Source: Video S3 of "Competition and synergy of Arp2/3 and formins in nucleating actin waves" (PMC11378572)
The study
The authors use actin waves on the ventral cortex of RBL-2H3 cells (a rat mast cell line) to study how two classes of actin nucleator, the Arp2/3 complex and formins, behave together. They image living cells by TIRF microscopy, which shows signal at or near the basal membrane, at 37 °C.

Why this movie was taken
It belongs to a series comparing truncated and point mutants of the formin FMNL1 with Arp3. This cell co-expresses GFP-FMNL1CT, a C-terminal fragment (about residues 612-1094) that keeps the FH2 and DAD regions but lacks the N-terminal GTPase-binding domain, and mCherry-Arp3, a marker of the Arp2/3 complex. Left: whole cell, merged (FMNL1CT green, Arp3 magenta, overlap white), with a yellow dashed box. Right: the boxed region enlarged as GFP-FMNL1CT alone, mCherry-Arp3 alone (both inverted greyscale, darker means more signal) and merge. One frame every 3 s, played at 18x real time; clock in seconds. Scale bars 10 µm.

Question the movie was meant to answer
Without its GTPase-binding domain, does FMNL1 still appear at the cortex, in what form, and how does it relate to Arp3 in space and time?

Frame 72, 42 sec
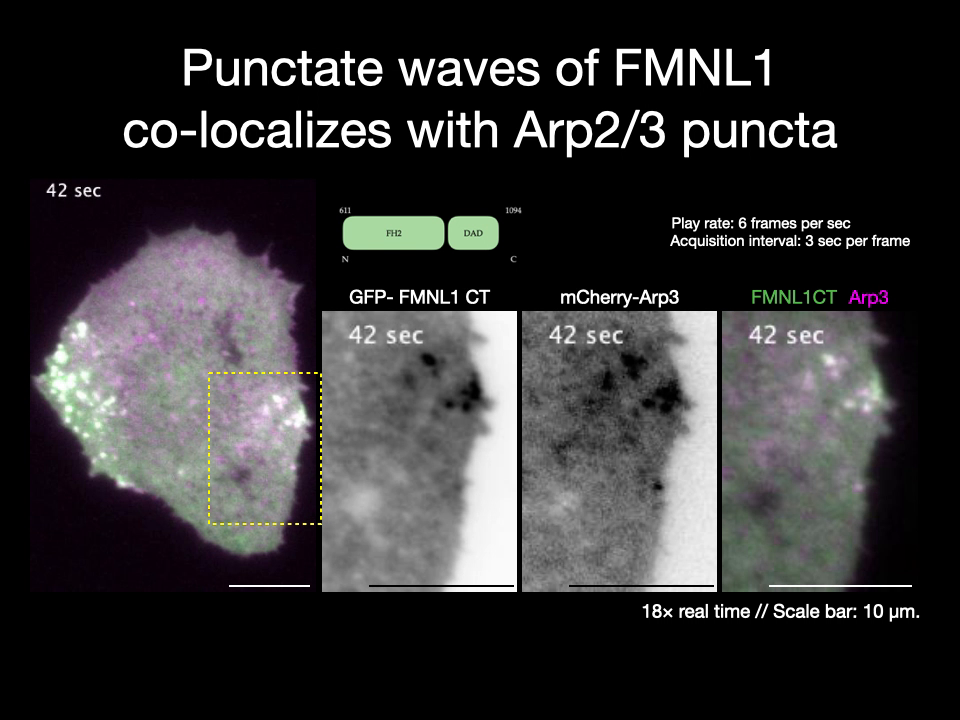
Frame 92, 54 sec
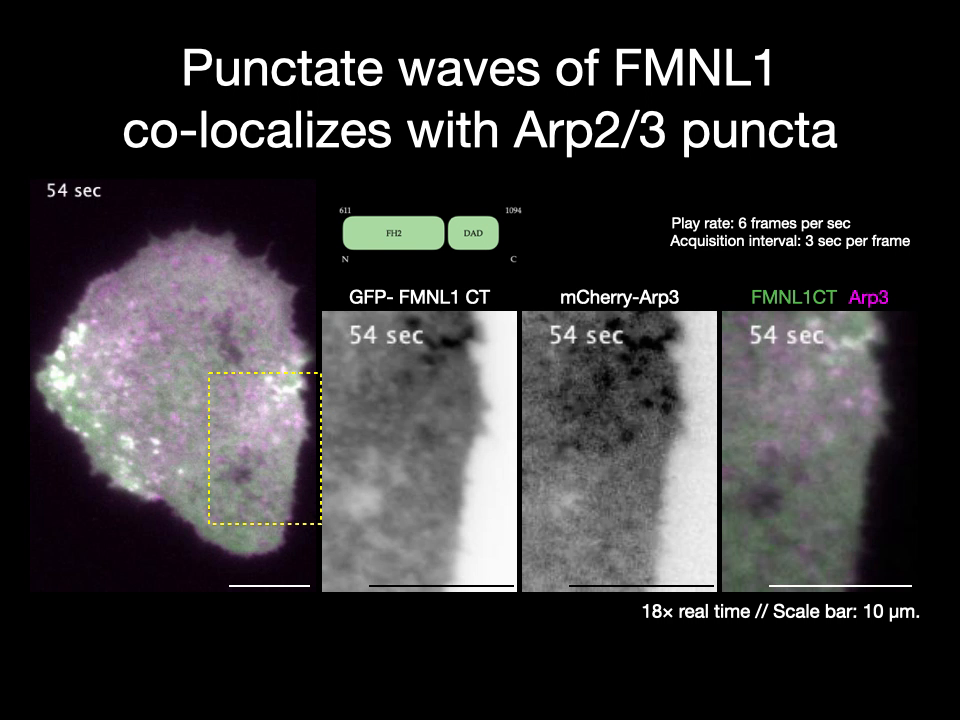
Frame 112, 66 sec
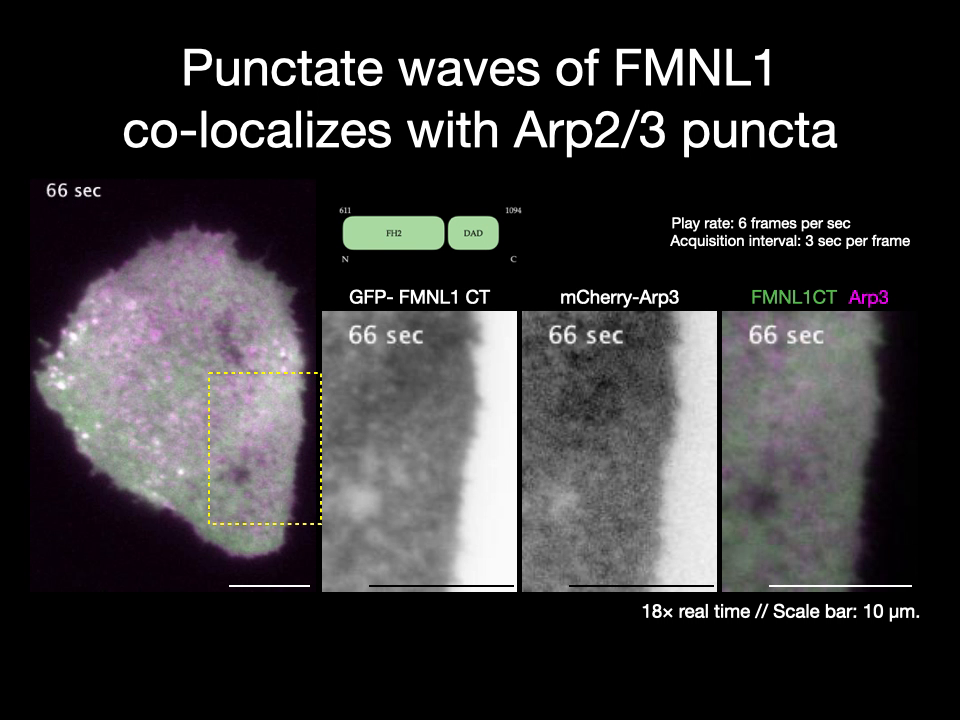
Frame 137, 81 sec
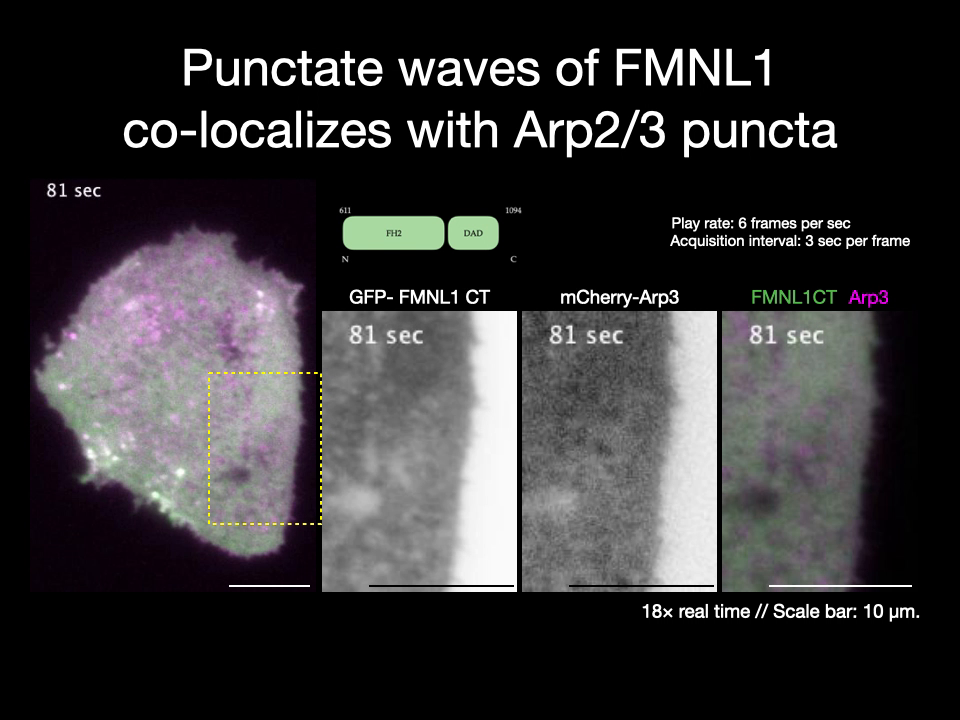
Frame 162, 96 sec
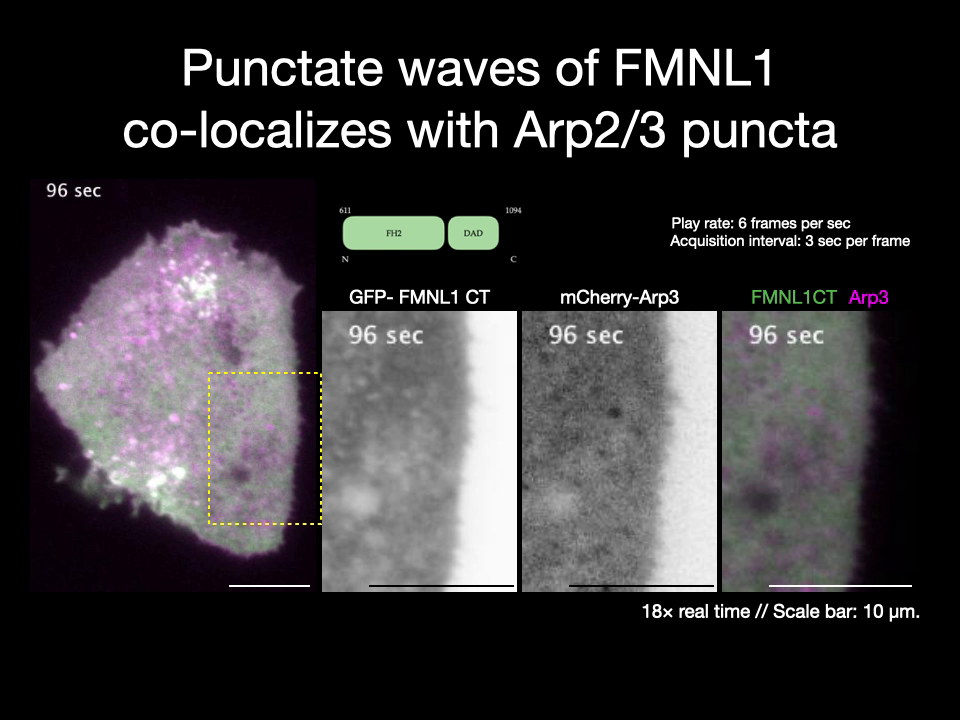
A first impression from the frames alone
The FH2-DAD fragment enters cortex that Arp3 already marks, reversing the order reported for full-length FMNL1. Seen: Arp3 puncta gather first, and FMNL1CT then fills the same sites, often within one 3 s interval. Most strong FMNL1CT puncta carry Arp3. At 162 s an Arp3-marked zone had only faint FMNL1CT, and it filled by 165-168 s. Context from the earlier notes: full-length FMNL1 and a DAD mutant that keeps the N-terminal half run ahead of Arp3 as diffuse bands. Inference: the N-terminal half supplies early diffuse membrane recruitment, while FH2-DAD reads out structures made by Arp2/3, probably filament ends. One formin could therefore have two separable cortical modes. Caveat: typical leads are shorter than the sampling interval, and Arp3 and GFP thresholds differ.

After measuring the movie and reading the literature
Truncated formin appears almost together with Arp2/3
In one cell, a formin fragment without its GTPase-binding half appears in the same cortical spots as the Arp2/3 complex, starting at most a fraction of a second after it, so the head start of the full-length protein is lost.

What is missing comes first. The proposed cause, FH2-DAD reading structures made by Arp2/3, needs Arp2/3 inhibition or an FH2 mutant with this fragment; neither is in the material I read. A firm order needs fast simultaneous imaging with swapped tags. All fragment measurements come from one cell.

The spatial claim holds. In the boxed cortex 310 of 323 fragment puncta lie on Arp3 signal, against 0.11 expected from shifted positions; 396 of 605 Arp3 puncta carry the fragment. The quoted front at 162 s is also there: Arp3 is ahead, and the fragment catches up by 168 s, with a smaller lead when pixels are chosen for late Arp3.

The order is subtle. Among whole-cell events not clipped by the display, the fragment's half-rise comes 0.76 s after Arp3's (CI 0.57-0.90), later in 80 and earlier in 25. Zero-lag simulations with matched noise or a compressive display gave no more than 0.06 s. Against an Arp3-first rule, only 5 events exceed one 3 s frame, half-decay shows no delay (-0.25 s, CI -0.56 to 0.22), and boxed cross-correlation is zero at three block sizes. Strong boxed blocks are slightly negative. The clipped majority, 263 of 372 events, could not be scored. The colours were excited sequentially, so part of the onset delay may be acquisition order, although a fixed gap should shift onset and decay alike.

The method can see a real lead: full-length FMNL1 precedes Arp3 by 3.3-3.4 s and the active mutant by 2.3-2.4 s, one movie each. The fragment has lost this lead. It has not gained a delay of similar size.

The source paper already reports the main point: co-localisation in space and time in 15/15 cells, a phase difference of 0.3 +/- 0.7 s, and a GTPase-binding domain that sets recruitment and timing. Figure 2C overlays the profiles and appears to show this episode. Figure 6F shows one punctum in step, and Figure S5 gives amplitudes and intervals only. Two recruitment modes have a precedent in mDia2.

What is left is a possible onset delay below one second, seen in one cell and unexplained. Binding to Arp2/3-made filament ends is a fair but untested inference. I keep the score low: a real association, an overstated reversal, and a conclusion mostly in print.

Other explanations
1. A true sub-second Arp3 lead at onset: about 40%. For: 80 of 105 unsaturated events, not reproduced by noise or compressive display; 162 s front; whole-cell +0.4 s. Against: 25 of 105 go the other way, boxed cross-correlation is zero, half-decay shows no delay, one cell, 3 s sampling. It is not a reversal comparable to the 2-3 s lead of full length.

2. Sequential acquisition. Methods state sequential excitation, listed 491 then 561 nm. If GFP is taken first, FMNL1CT looks late by the gap. Likely adds something (about 50%). Against it as the sole cause: a constant gap should shift rise and decay alike, yet rise is +0.76 s and decay -0.25 s (CI -0.56 to 0.22). Order and gap for this movie are not stated.

3. Noise, threshold or display scaling. For the onset difference, weakened: simulations gave 0.00-0.06 s. For the large half-decay difference (-2.65 s), supported: it shrank to -0.25 s without saturated events. Other display curves were not simulated.

4. Membrane or focus movement common to both channels: about 5%; predicts in-step timing, but overlap is punctate. No membrane marker here.

5. Carriage by endogenous formins: about 10%; full-length FMNL1 is not clustered with Arp3.

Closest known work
PMC11378572 (source, opened) is nearest: same movie, fragment, co-timing and role of the N-terminal half. Left as new: only a possible sub-second onset delay in one cell.

PMC2229861 (opened, passages): mDia2 lacking its GTPase-binding domain concentrates at leading edges with Arp2/3; the authors consider FH2 binding to barbed ends or another targeting mechanism and conclude there are at least two recruitment mechanisms. Same two-mode idea; other formin, cell and structure, no wave timing.

PMC10985548 (opened, passages): same laboratory and waves; FMNL1 about 1 s after FBP17, three formins before actin; no FMNL1CT in those passages.

PMC10515902 (preprint): could not be opened. PMC5364437 and PMC4432619: search entries only.

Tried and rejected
Arp3-first by a frame or more as a rule: rejected, half-rise later by over 3 s in 5 of 105 unsaturated events and boxed lag zero. Misregistration: rejected. Method blind to lags: rejected. Onset difference due to noise or a compressive display: not supported. My first reading that FMNL1CT falls about 2.6 s before Arp3: dropped, largely saturation. My first reading that scaling explains the onset difference: weakened. Selection bias alone for 162 s: not supported, but the effect shrinks from 6/26 to 4/11. First attempt at puncta overlap and unsaturated events failed on an error and was rerun. The half-rise test was not run on the control movies.

